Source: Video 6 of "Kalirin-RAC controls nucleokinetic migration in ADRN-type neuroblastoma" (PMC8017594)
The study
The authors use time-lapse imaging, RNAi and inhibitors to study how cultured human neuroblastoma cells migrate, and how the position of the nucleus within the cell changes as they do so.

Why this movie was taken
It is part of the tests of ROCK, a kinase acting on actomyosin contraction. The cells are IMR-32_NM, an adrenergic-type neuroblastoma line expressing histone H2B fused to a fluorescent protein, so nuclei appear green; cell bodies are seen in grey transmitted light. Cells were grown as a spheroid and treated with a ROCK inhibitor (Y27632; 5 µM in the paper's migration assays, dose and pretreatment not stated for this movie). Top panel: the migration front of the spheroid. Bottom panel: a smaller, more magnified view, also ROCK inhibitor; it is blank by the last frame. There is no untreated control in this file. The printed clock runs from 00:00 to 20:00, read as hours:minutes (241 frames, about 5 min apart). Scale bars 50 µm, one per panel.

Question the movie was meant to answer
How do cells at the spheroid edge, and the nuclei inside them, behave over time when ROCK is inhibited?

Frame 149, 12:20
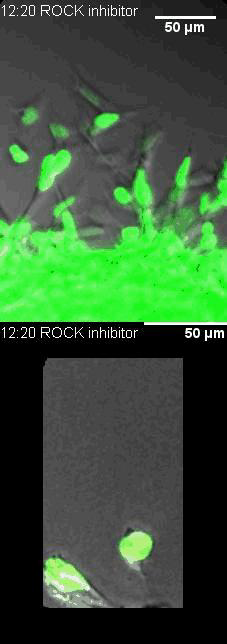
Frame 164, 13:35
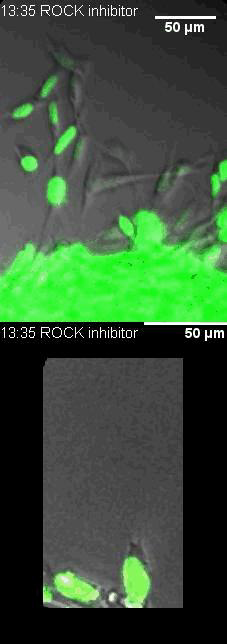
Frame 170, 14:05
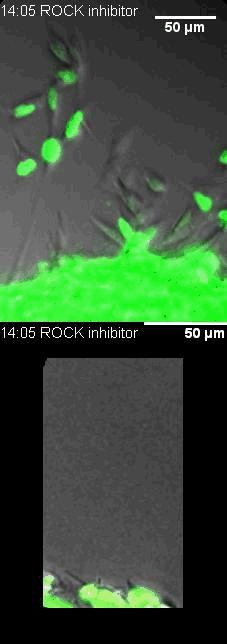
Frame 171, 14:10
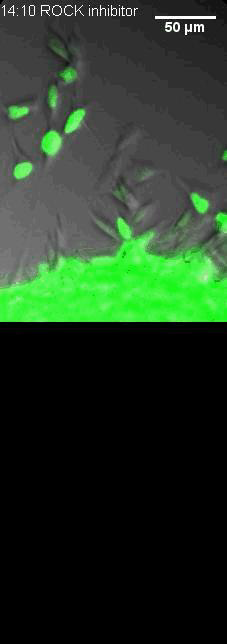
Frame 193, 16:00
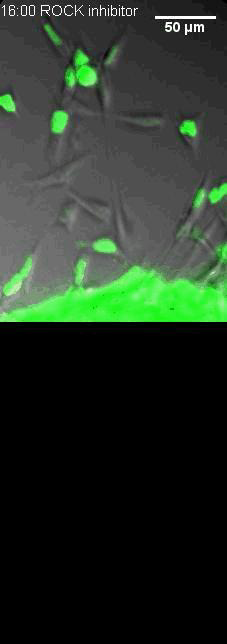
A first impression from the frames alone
The spheroid edge recedes as a gap opens behind the emigrants, suggesting that lost outward traction lets the spheroid retract. Seen: for about 12 h the edge stays roughly in place behind a crowded, interconnected fringe. From about 12:30 the fringe thins, a sparse zone opens, the edge becomes more convex and it recedes until almost out of view, while outer cells broadly hold position. Inference: edge cells may have pulled on the spheroid margin and kept it spread, and once their links fail the mass rounds up or pulls away. This would be notable under ROCK inhibition, which should weaken active contraction, because surface tension from cell-cell adhesion could suffice. Alternatives are depletion of edge cells by emigration, death, loss of inhibitor activity over time, or the spheroid detaching or rolling. The order of strand loss and recession is not yet established.

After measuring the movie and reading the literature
One tumour spheroid margin withdraws from emigrated cells
In the one drug-treated tumour-cell ball filmed for 20 hours, the visible edge stayed put for almost 13 hours and then withdrew at least 63 micrometres as a body, while the cells outside did not follow; why it did so cannot be told from the film.

What cannot be tested comes first: the film shows one edge of one spheroid, with no whole-spheroid view, strand cutting, traction map or matched long control. The cause of the movement is therefore open.

The movement itself is real, in 1 of 1 spheroid and 5 of 5 column bands. A crowded fringe covers a margin that holds its position for hours. At frame 154 (about 12:45; 95% range 151-157) the edge begins a withdrawal that reaches 63 µm by frame 216. Texture inside the margin moves inward too, at 14.6 µm/h [12.0, 17.0] in frames 166-200, against 1.7 [-0.2, 3.5] in the stable period. Material outside does not share this sustained motion, so stage drift is unlikely. Because the mass moves, depletion of edge cells by emigration cannot be the main account.

The first reader's statement that outer cells hold position is only partly right: the left group first climbs away, over frames 130-190. Greater convexity is not progressive rounding, since the fitted radius grows afterwards.

Two kinds of movement remain. In frames 121-150 the texture converges sideways, -10.0 µm/h per 100 µm [-13.9, -6.0], as in compaction, although stable-period windows wander up to +7.1. During the main recession convergence is absent and the patch moves almost uniformly, as expected if the whole spheroid slides or turns. I put whole displacement at about 50% and local retraction at about 40%.

The proposed trigger, lost outward traction, is not established. Fringe occupancy drops at frames 155-156, not separable from the edge break. By column band, fringe loss came first in 3 of 5, tied in 1 and came later in 1, with the confound that fringe cells merge into the edge mask. Against the trigger, slow inward motion is present while the fringe is dense, and strands are still attached after onset, one on the left until about frame 168-170 and others on the right through 186. Gradual weakening of traction is not excluded.

The only other ROCK-inhibited edge, in Movie 5, advances over 8.3 h (0 of 1 repeats), but that film is shorter than the delay.

The paper labels the movie a migration front and reports failed cell detachment. Figures 4, S4 and S9 and the searched review passages contain no edge-position record. The nearest opened work, PMC11285874, reports that myosin inhibition can induce aggregate dewetting, so retreat under weakened contraction is not surprising. What is left is a single delayed example, of limited interest until replicated with the whole spheroid in view.

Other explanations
Local de-adhesion and retraction (dewetting-like): about 40%. For: lateral convergence -10.0 [-13.9, -6.0] µm/h per 100 µm beforehand; folding fringe. Against: uniform motion during the recession itself, no shrinking radius.
These two concern the kind of movement; the next two concern triggers and can coexist with either.
Trigger, loss of outward pull by strands: about 20-25%. For: fringe step (155-156) and edge break (154) nearly coincide. Against: no lead of fringe loss resolved; slow inward texture motion in 121-150 while the fringe is dense; by eye a left strand still joins the margin until about frame 168-170 and right strands through 186, well after onset; speed is sustained for hours, not a decaying recoil.
Trigger, fading inhibitor and returning contraction: 10-15%, untestable; no dose or renewal given for this movie.
Depletion by emigration: about 5%. Against: texture moves with the edge; nuclear area outside falls from 5406 to 2552 px between frames 146 and 156, though touching nuclei and merging into the edge mask make that count weak.
Death: under 5%; the paper reports viability unaffected.
Stage drift, focus or threshold: under 3% for the main motion.

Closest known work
Nearest opened: PMC11285874, S180 aggregates spreading on gels. Blebbistatin lowers strain energy by 97% and 'can induce aggregate de-wetting'; it also describes protrusion retraction, detachment and inward flow. Same: an adherent aggregate can retreat with contractility inhibited. Different: cell type, drug, substrate, and no delayed retreat behind emigrants. Left as new: one delayed instance in a neuroblastoma spheroid under Y27632, if it is retraction at all.
PMC10403547 (opened): Y27632 lowers tissue surface tension and delays 3D segregation, with final geometry little changed; suspended mixtures, no substrate edge.
PMC12442610, PMC11908352, PMC5691206: not opened, abstracts only; spheroid wetting or spreading. Douezan and Brochard-Wyart 2012, 'Dewetting of cellular monolayers', seen only in the reference list of PMC11285874.

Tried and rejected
First edge script failed on an import, redone in a check. Column-wise ordering was mixed: fringe half-loss at frames 153, 161, 147, 167, 161 against edge 165, 165, 147, 163, 162, so fringe loss came first in 3 of 5 bands (by 12, 4 and 1 frames), tied in 1 and came later in 1. This partly favours strand loss first, but fringe cells merge into the edge mask, so it does not decide. Nuclear counts are unreliable because nuclei touch. Curvature before frame 160 is unreliable because of fringe bumps. Gap texture mixes migrating cells and shares +8.8 ± 2.9 µm/h inward in frames 151-160 only. Searches found no closer open paper.

